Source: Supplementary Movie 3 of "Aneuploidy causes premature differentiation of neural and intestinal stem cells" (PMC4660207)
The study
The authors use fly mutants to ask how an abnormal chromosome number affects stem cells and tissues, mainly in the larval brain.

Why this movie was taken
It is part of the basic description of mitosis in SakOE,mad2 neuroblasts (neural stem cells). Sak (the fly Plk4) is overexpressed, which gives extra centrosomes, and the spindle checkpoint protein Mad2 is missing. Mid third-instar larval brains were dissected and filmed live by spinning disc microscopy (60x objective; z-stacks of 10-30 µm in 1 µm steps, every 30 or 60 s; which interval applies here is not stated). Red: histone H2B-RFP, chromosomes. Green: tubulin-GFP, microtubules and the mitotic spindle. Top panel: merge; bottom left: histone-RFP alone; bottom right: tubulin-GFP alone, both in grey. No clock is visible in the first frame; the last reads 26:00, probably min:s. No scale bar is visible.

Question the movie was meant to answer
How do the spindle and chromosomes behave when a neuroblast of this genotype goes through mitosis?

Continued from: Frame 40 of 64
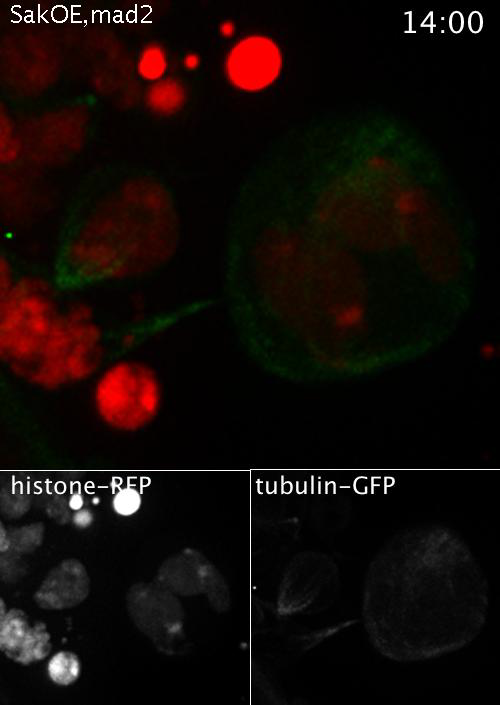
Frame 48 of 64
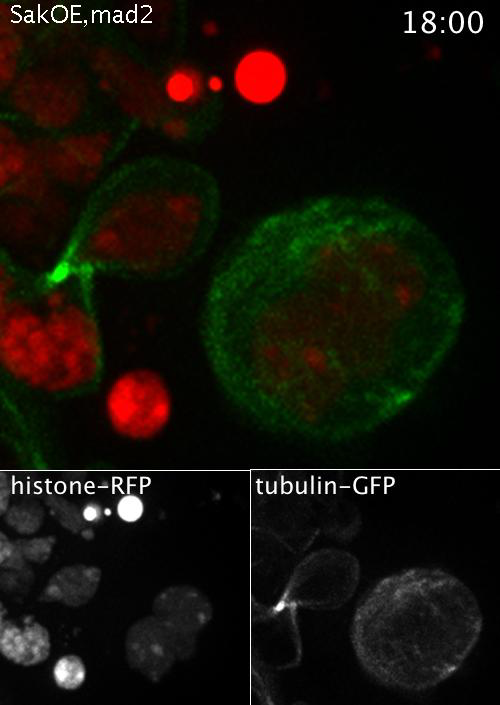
The binucleate neuroblast is settling into interphase by replacing pole-focused microtubules with a network around the cell. Its upper cloud rebounded at 14:30 along with tubulin in neighbours, confirming that the drop at 14:00 was mostly display scaling. The cloud then dispersed while the small daughter's focus stayed strong, favouring real loss of nucleating activity there. Microtubules now form a cortical shell, while a focus on the lower cortex has strengthened since 17:30: perhaps a centrosome that stayed active, or one entering the sampled plane.

The two nuclei now overlap with only a faint boundary, and each shows more than one dense spot. Fusion or simple overlap in depth could explain this.

The daughter's tip has narrowed into a neck capped by its focus, probably stretched by an attachment to neighbours or growing as a process. The separate tubulin-rich process swung off the neuroblast by 15:30 without deforming it and crossed the daughter, further supporting a neighbour's process over a bridge.

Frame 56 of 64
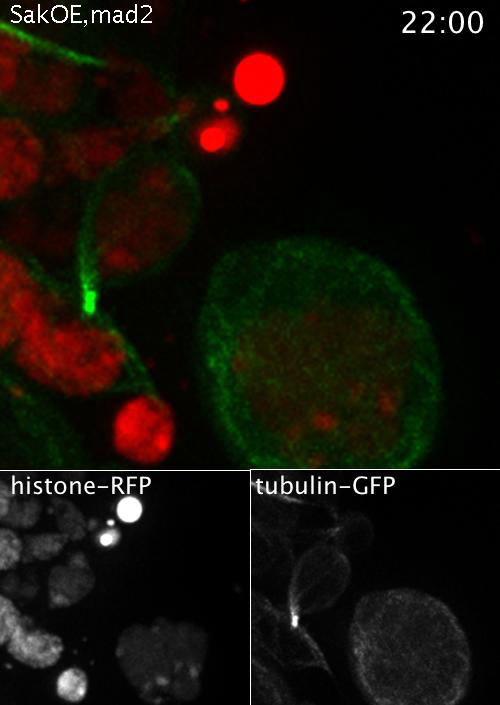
The binucleate neuroblast is packing its chromatin into what now looks like one large, lobed nuclear territory. The faint boundary between its two nuclei was still visible at 18:00. By 20:00 the outline had three lobes, the third probably the side lobe of the crescent-shaped nucleus coming into view, and by 22:00 the clefts had mostly closed. Continued swelling could press separate nuclei together; envelope fusion is possible, but without an envelope marker, overlap in depth cannot be excluded. Several dense spots persist, so the heterochromatin has not gathered into one cluster.

The focus on the lower cortex broke into small spots at 18:30, then faded. A weak, aster-like patch appeared at the opposite cortex by 21:30, perhaps another centrosome or a different sampled plane. No organising centre dominates.

The small daughter keeps its strong focus, now two adjoining spots, perhaps separate centrosomes. A thicker microtubule bundle runs from it along the lengthening neck, anchored against a neighbour while the cell body pivots, favouring tethering over free outgrowth.

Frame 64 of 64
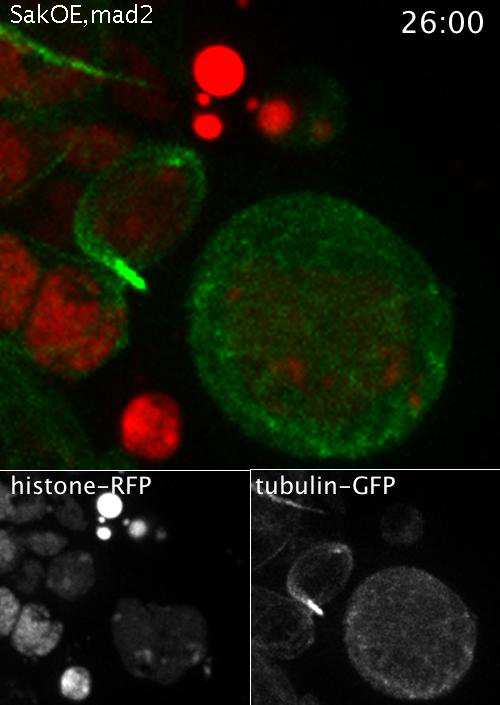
The undivided neuroblast ends the movie in interphase, with its chromatin still in one large, lobed territory and no sign of a second attempt at division. A notch between two lobes was clear again from 23:00 to 24:00, so the nuclei may be pressed together instead of fused. Brief flank distortions relaxed into a near-sphere by 26:00, while tubulin spread into a cortical shell and cytoplasmic mesh. The aster-like patch sent streaks over the nucleus until about 24:00, then faded, so any centrosome there did not become a lasting organiser. Several heterochromatin-like spots persist. A small histone body beside the main mass appears only at 26:00; it could be a micronucleus, a lobe entering the plane, or one of the histone specks that drift past the cell.

The small daughter keeps its bright rod and has gained a second, weaker tubulin focus at its opposite end, perhaps another inherited centrosome. Its neck shortened and swung away from the neighbour, weakening my tethering idea.

Overall, the poles had clustered incompletely when anaphase began about 5 min after probable envelope breakdown. A three-way split followed, and one furrow failed: the daughters are probably aneuploid, and the larger holds two chromosome groups. Loss of Mad2 probably removed the chance to wait, but nothing in the movie reports checkpoint activity.

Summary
The neuroblast uses centrosomes to organise microtubules, kinetochores to attach chromosomes, and a furrow to split the cell. With Sak overexpressed and Mad2 absent, extra poles can form and anaphase is not held back by the checkpoint. About half a dozen or more microtubule foci appeared as chromosomes condensed in prophase, before the clock began. From 00:00, very probably envelope breakdown, microtubules penetrated the chromosomes. By 03:00 clustering had reduced about nine foci to four or five, and by 04:00 three poles dominated. Chromosomes were pulled along competing axes and never formed a single plate. Anaphase began at about 05:00; three groups had split by 05:30 and reached the poles by 06:00, with one or two laggards. A furrow isolated one group by about 07:00. A second waist formed between the others by 08:30, narrowed by only about a fifth, was reopening by 10:00 and was almost gone by 10:30. The larger cell rounded up with two nuclei, which had come to look like one lobed territory by 22:00, and stayed in interphase until 26:00.

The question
In this neuroblast, many microtubule-organising sites cluster incompletely, the spindle becomes tripolar, and chromosomes enter anaphase unaligned. They separate three ways, but only one of two furrows lasts, leaving a small daughter with one group and a large daughter with two. The movie answers clearly for this one cell: foci in frames 5-14, clustering in 18-20, anaphase in 22-24, furrows in 25-34. It answers only partly for the genotype. In the companion movies, anaphase is visible at about 08:00 in wild type and 07:00 in a Sak-only cell that gathered its extra foci onto one main axis. This cell was earlier, but another SakOE,mad2 cell (Movie 4) formed a bipolar spindle and divided at about 07:30-08:00. One cell per movie cannot assign the early anaphase to Mad2 loss. Centrosomes and chromosomes could not be counted, so aneuploidy is probable but not shown.

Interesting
1. One furrow closed while its partner regressed. The microtubule bundle at the second waist faded at most about one frame before the waist began to open, so timing barely separates a weak midzone from a chromatin strand blocking closure. I am sure of the regression; confidence in the midzone is low to moderate. Another SakOE,mad2 cell (Movie 5) also ends with two nuclei in one cell. Imaging Feo or Pavarotti with myosin, and cutting the strand by laser, would separate the causes.

2. The small daughter kept a strong microtubule focus while the large cell lost its dominant organisers. Wild-type neuroblasts keep one active centrosome, the one with the daughter centriole (PMC7433902), and the large cells in the wild-type, Sak-only and Movie 4 recordings kept strong asters. Centrosome regulation or daughter identity may therefore be disturbed here. Confidence is moderate, because foci can leave the sampled plane. Centriole, γ-tubulin, Centrobin and Miranda markers would test it.

3. Two nuclei came to look like one lobed territory. A notch between lobes was clear again at 23:00-24:00, so pressing together or overlap in depth is at least as likely as fusion. A lamin marker would decide. Following the cell into its next mitosis would show whether both chromosome groups enter one spindle, raising ploidy, and whether the extra poles multiply.

